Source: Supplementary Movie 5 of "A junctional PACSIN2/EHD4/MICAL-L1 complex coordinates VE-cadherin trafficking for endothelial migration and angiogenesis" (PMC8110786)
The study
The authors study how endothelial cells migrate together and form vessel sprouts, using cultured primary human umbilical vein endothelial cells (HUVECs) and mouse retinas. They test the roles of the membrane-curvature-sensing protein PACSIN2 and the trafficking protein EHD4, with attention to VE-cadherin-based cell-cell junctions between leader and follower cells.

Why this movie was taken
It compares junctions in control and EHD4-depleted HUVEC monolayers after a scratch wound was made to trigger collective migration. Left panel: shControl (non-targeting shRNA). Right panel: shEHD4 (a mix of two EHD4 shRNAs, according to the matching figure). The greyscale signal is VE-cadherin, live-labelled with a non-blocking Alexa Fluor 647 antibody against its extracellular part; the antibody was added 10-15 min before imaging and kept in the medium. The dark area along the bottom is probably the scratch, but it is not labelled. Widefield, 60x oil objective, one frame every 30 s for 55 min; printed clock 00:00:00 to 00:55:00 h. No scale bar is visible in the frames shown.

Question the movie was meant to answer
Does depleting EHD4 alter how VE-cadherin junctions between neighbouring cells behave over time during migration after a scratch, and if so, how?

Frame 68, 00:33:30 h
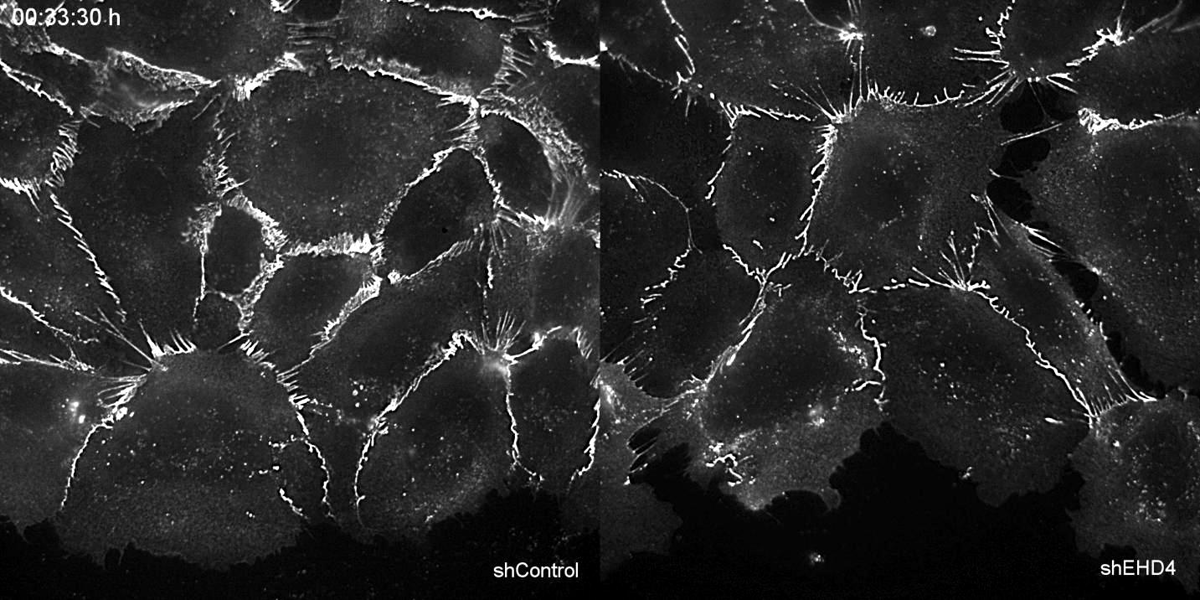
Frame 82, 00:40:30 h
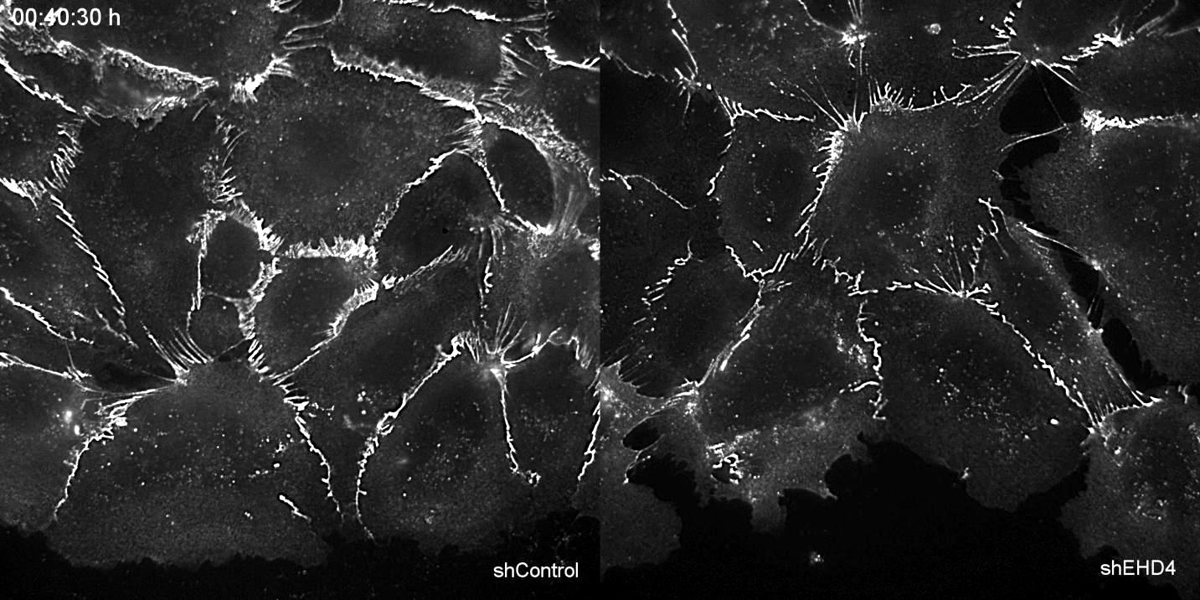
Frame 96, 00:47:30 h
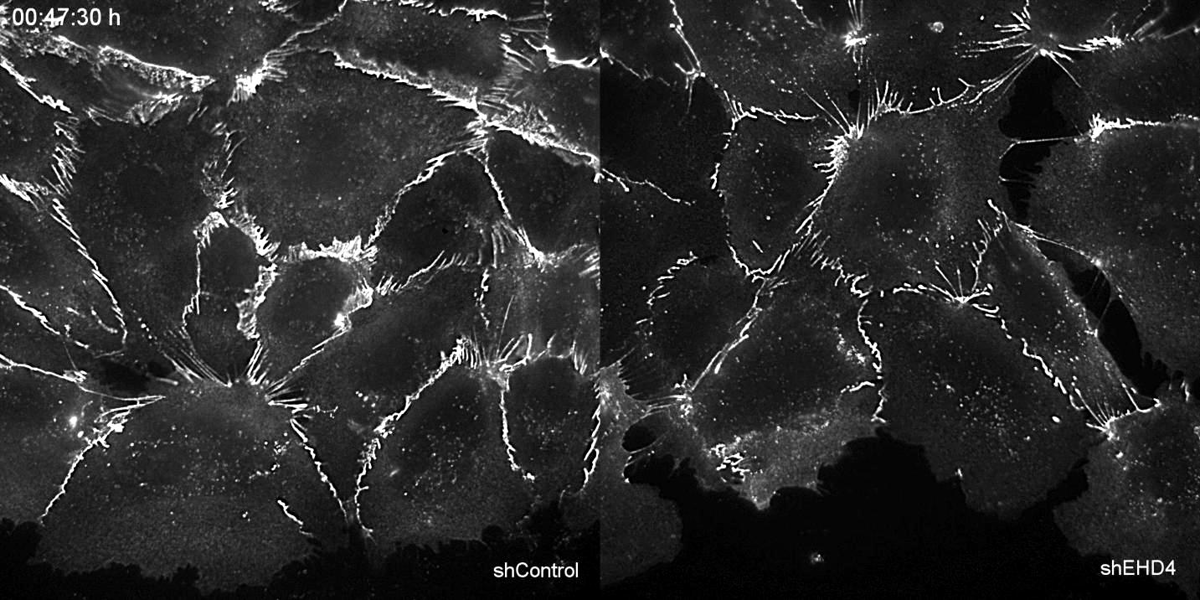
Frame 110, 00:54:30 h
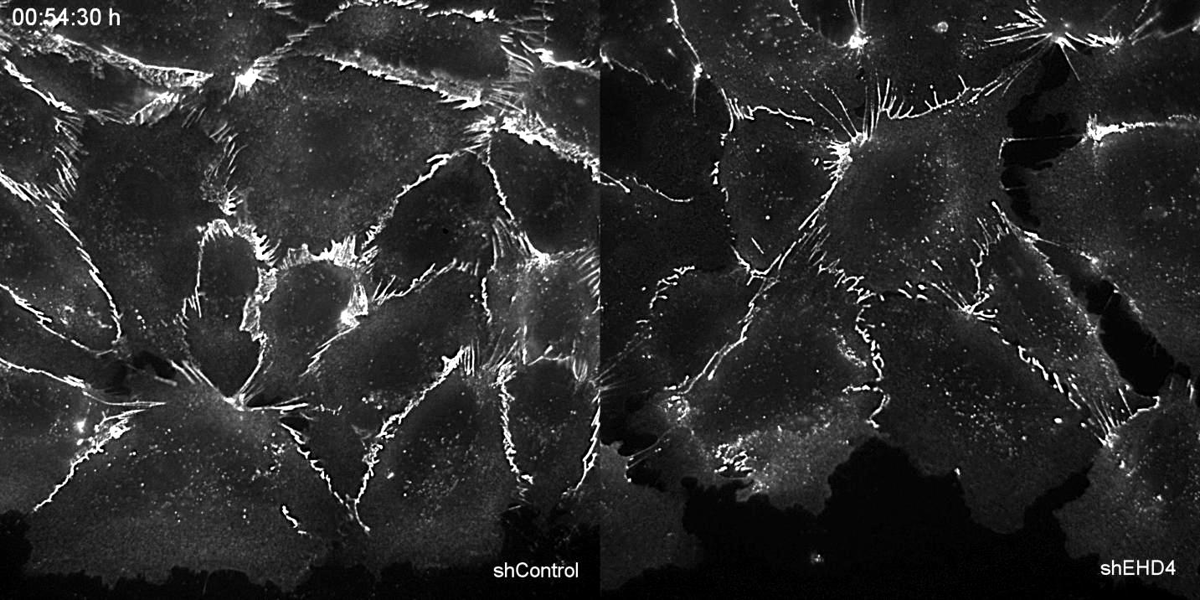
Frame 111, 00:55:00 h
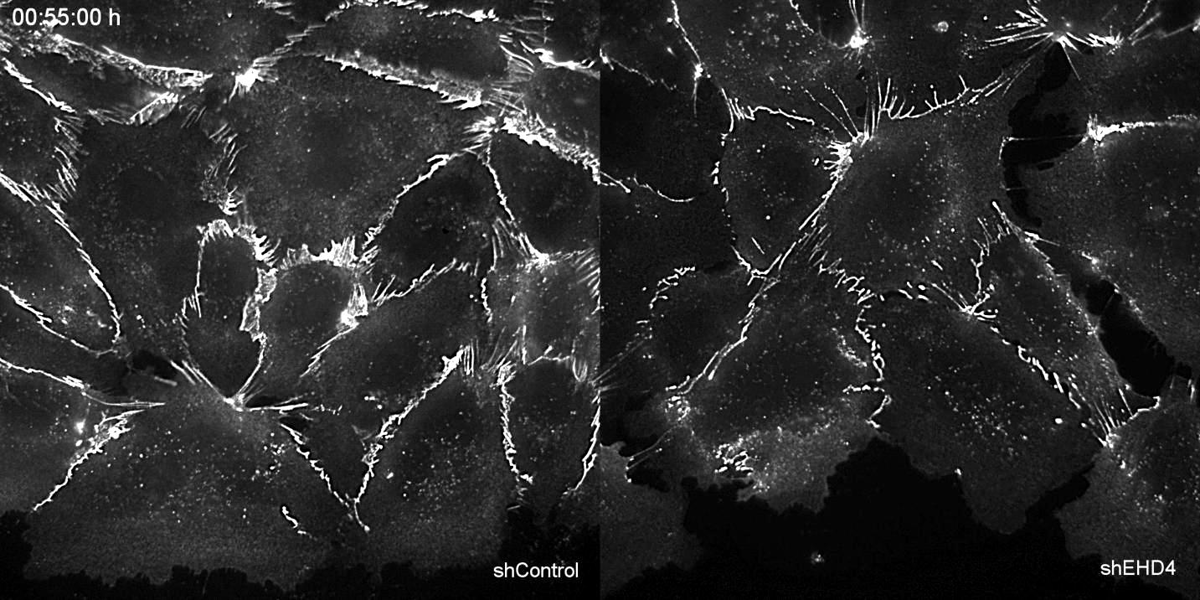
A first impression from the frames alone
A control fan of long teeth collapses at about the time a nearby overlapping sheet lets go. Seen: long VE-cadherin teeth radiate from this vertex until frame 85. By frame 89 most are gone and by frame 95 essentially one oblique strand remains, above a shorter, denser comb. The notes place release of the streaked sheet beside the oval cell at 43:00-43:30 (about frames 87-88), in the same interval. Inference: the two structures may share one load path, so losing one unloads the other and its teeth are cleared within minutes. This bears on the EHD4 question: control fans can be removed quickly, whereas the upper depleted fan never was. However, the depleted fan may simply never have been unloaded. Persistent teeth could then mean persistent pull and not defective turnover.

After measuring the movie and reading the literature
Teeth start fading before a neighbouring contact snaps
In one control fan of junction teeth, fading of the outer parts began minutes before a nearby overlapping contact snapped, and teeth were lost one at a time on both sides of the snap, so the snap did not start the loss, though it may have hastened part of it.

When front cells advance, VE-cadherin junctions with their followers are drawn into teeth. The reader saw one control fan of teeth 'collapse' as a nearby streaked overlap let go, and suggested a shared load path. Cause cannot be tested here: there is one fan, one release and no tension or actin channel.

The release is real: the overlap is stretched in frame 87 and gone in frame 88, with its lower anchor jumping about 9 px while distant junctions do not.

The fan changes piecemeal and does not collapse. Of five teeth followed, one persists. Of the four that lose their outer part, two do so mostly before the release (gone near frame 75; two-thirds gone by 85) and two mostly after it (frames 90-94; a break at 103-104). Outer signal 28-42 px from the vertex starts falling after frames 76-79, and about half is left in the last frame before the release. So loss began before the release, which is the reader's own refutation of release as the trigger.

Several measurements narrow this. Part of that fall is the surviving long strand dimming in its middle. Closer in and without that strand, 76% is still left at frame 87, and decline is slightly faster after the release. In the wide wedge about 80% is left, and the tooth bases brighten until after the release. One tooth fades faster afterwards, one ridge threshold gives a step at frame 88, and the fan base moves about 1 px in the release interval, more than usual. A contribution from the release is therefore not excluded. Against unloading, the longest tooth grows across the release and the base moves away from the tips.

For the EHD4 question, one snap did occur at the upper depleted fan, at frames 11-12, and the neighbouring teeth kept their signal. This single case counters the statement that the depleted fan was never near an unloading event, but a snap may also raise load on neighbours, so it does not show slow turnover.

The source paper already describes control teeth as gradually resolved and depleted ones as longer, longer-lived and breaking (Fig. 6d-g). What remains is a near coincidence in time, plus one control strand that elongates and breaks like the depleted example. Earlier papers opened place such junctions under unbalanced pull, without a release-to-tooth-loss link in the passages read. I conclude that this is most likely ordinary turnover, of low interest, with coupling unproven.

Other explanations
1. Release as a minor accelerator of loss already under way. For: items listed against the best explanation. Against: other measures slow after the release. About 17%; not excluded.
2. Common upstream cause: slow pulling by moving cells thins teeth and finally snaps the overlap. For: anchor motion of 0.6, 0.8, 0.7, 1.2 px/frame at frames 83-86 while the fan was fading. Against: no tension channel, n = 1. About 10%.
3. Reader's reading, release as main cause through a shared load path. Against: loss begins about 8-10 frames earlier; the base moves away from nearly static tips, and the longest tooth grows, which is not what unloading should do. About 5%.
4. Imaging artefact. Smooth brightening of the control panel (29.8 to 55) cannot explain selective loss of outer segments, but sharpening, saturation and the measurement shell do change the size and timing of the decline. About 3%.

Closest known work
PMC8110786 (source, opened): nearest. Gradual resolution of control teeth, elongation and breakage with EHD4 loss. Same process; left over is only the near-coincident release, for which coupling is not shown, and one control strand that also breaks.
PMC4947187 (opened, passages): focal adherens junctions move under unbalanced pull; Y-27632 lowers tension and the fraction of pacsin2-positive junctions. Same tension framework; drug-wide release, and tooth loss after a neighbouring contact fails is not reported in the passages read.
PMC13404086 (opened, passages): SNX9 depletion makes asymmetric AJs longer and longer-lived; same measures, no release coupling in the passages read.
PMC6159904 (Hayer 2016; tried, not in the open collection): untested.
PMC13137838: abstract only.

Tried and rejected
My earlier wording that 63% of the fan was lost by frame 88 and that loss then slowed was too broad: it came from one shell (28-42 px), part of it is dimming of the surviving long strand, and other shells and the wide wedge give smaller early losses or none. My earlier 85% was too high. Also rejected: fixed-frame ridge length, biased by vertex drift; the tooth traces after T1 merges onto T3; the automatic tip tracker, saturated at its limit. Threshold-dependent ridge steps are reported, not relied on. The depleted fan falls before the snap and varies later as teeth merge or leave the wedge, so only frames 10-20 are compared. Most other jumps from the snap scan were not followed up.

